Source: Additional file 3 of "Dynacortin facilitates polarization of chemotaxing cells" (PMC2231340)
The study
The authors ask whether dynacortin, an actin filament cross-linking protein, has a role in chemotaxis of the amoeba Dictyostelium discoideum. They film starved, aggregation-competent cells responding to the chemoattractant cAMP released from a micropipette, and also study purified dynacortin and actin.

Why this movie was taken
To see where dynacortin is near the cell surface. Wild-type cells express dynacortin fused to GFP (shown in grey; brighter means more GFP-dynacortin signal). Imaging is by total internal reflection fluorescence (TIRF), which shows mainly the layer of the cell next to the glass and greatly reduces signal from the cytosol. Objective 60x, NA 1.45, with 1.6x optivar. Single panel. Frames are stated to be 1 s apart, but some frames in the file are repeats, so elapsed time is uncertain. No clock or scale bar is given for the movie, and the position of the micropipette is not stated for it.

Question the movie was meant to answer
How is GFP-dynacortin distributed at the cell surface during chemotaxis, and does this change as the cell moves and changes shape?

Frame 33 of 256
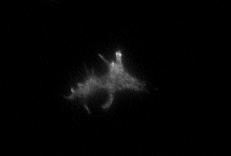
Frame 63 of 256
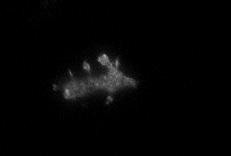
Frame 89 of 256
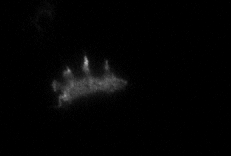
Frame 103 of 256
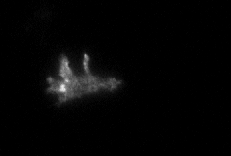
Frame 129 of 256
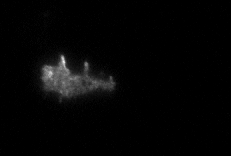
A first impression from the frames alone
Flank contacts form in order from rear to front and repeat one life cycle: thin process, pad, wedge, dynacortin-rich spike. Seen: three neighbouring sites on one flank start as thin processes (about frames 30-44 for club and rod, 59-63 for the third). Each widens into a pad or lobe (club 44-66, rod site 59-73, third site 95-117) and then narrows. The second and third sites become dynacortin-rich spikes, at 81-110 and 129-132. The sites are staggered: at frame 63 the rear site is a wide club, the middle one a small patch and the front one still a thin process; by 88-89 the rear site is a faint spike, the middle a bright spike and the front one just widening. They sit at roughly even intervals and barely move on the glass. The notes describe each site separately. Inference: a thin process may act as a pioneer foothold that templates a pseudopod, with a new one laid down each time the front has advanced a set distance. Cross-linked actin would then be the late, load-bearing stage of each foothold. The club dims as it narrows, so the final enrichment is not universal.

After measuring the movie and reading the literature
Thin footholds widen in turn beside crawling amoeba
In one crawling amoeba, three contacts that stay put on the glass along one side each broadened from a thin streak into a pad, one after another from back to front, but the thin streak was the first thing seen at only two of the three, and only one clearly ended richer in the actin cross-linker dynacortin.

What could not be tested comes first: this is one cell, with no marker for membrane or filopodia, and I did not run a chance test for streaks and pads coinciding. Whether a streak causes a pad is therefore open.

The flank facing roughly toward the micropipette carries contacts that stay where they formed on the glass while the cell crawls left. The core of the first reader's observation is real. Three of three neighbouring contacts widen in turn from rear to front, at about frames 41, 58-61 and 88, with near-vertical kymograph tracks. Repeated frames distort time but not order.

The tidy life cycle does not fully survive. The club's streak is visible by frames 3-6 and the rod's by about 6-7, so these began nearly together; only their broadening is clearly staggered. The third site's streak is the leftover corner of a broader lobe at 46-53, so there the order was lobe, streak, pad, spike. A second streak beside the rod faded without making a pad. The ending differs too: the rod grows longer and richer in dynacortin (about 1.2-1.4 times body as a pad, up to 1.8 as a spike, dipping to 1.4), the third site gains little, and the club falls from 1.8 to 0.7. Clear final enrichment is one of three.

The rule of a new foothold per set advance is not supported. At widening the front was 40, 29 and 12 pixels ahead, and spacings were 15, 18 and 20-22 pixels. Rear-to-front order is largely what fixed contacts beside a moving cell would give.

Counting the pads I listed by eye in this cell, a streak preceded 8 of 10, but it was the first contact seen in only 3 of 10, or 4 with a dot; the rest began as a lobe, blob or patch. In the second TIRF movie no ordered series was found (0 of 1) and patches thinned into processes. A 'thin process' in TIRF may also be one edge of a broader lobe; haze beside the third streak fits this.

The paper reports dynacortin in feet, filopodia and pseudopodia, and Fig. 1E appears to show this cell as a still, but I found no sequence in what I read. Filopodial contacts overrun by a lamellipodium are known in fibroblasts, and adhesion is known to regulate Scar/WAVE in Dictyostelium. What remains new is the ordered widening of three contacts in one amoeba: a modest case of a known kind.

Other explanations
1. Pioneer foothold, a thin contact that promotes the pseudopod filling it (about 20%). For: 8 of 10 listed pads follow a streak, after roughly 20 (T) to 40 (R) unique frames. Against: streak is first contact in only 3 of 10, two pads have none, one streak aborts, 0 of 1 other movie. Needed and not run: randomised coincidence null, membrane marker, filopodia-lacking cells.
2. TIRF geometry, a broad process above the evanescent field of which only an edge touches (about 15%, may contribute throughout). For: diffuse haze beside T at 54-57 and 84-87. Against: long straight C streak for about 35 frames. Needed: simultaneous epifluorescence or membrane channel; not available.
3. Regular laying-down at a set advance distance (below 5%). Tested and against: 40, 29, 12 px; gaps 15, 18, 20-22; C and R present almost together.
4. Drift, bleaching, splice or display artefact (below 2%): neighbouring sites change in different directions at once.

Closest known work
Nearest: PMC4167701 (opened, passages): in rat fibroblasts a filopodium makes a first surface contact, the lamellipodium advances along its shaft, and the shaft adhesion elongates and later grows sideways. Same: thin contact, then broad protrusion filling it. Differs: integrin adhesions, fibroblast spreading, no dynacortin. Left as new: only the description of three such contacts widening in rear-to-front order in one chemotaxing Dictyostelium cell.
PMC7425996 (opened, passages): in Dictyostelium, adhesion drives Scar/WAVE activation and phosphorylation, which times pseudopods; no thin-contact stage in the passages read.
PMC8352590 (opened, passages): DdMyo7/VASP and filopodia formation at the actin-rich cortex and pseudopod; passages read do not report filopodia becoming pseudopods.
PMC3791455 (abstract only, not opened): macrophage filopodia hold bacteria until a lamellipodium protrudes.
PMC2231340 (opened): dynacortin in feet, filopodia and pseudopodia, without order or timing.

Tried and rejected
Fixed x-window peak tracking mixed neighbouring sites and body; replaced by windows on the distal parts plus fixed-threshold shape. Windows still catch neighbours late (C after frame 90), so those values are ignored. Relative-threshold width overstates faint diffuse signal before contact (C frames 1-33), so early widths rest on a check and direct views. Kymograph rows 68-106 mostly show the body and opposite flank. Set-distance laying-down was tested and rejected. Not run: a randomised null for streak-pad coincidence; an earlier wording that the coincidence looked more than chance is withdrawn. Exact seconds are not claimed because frames repeat.

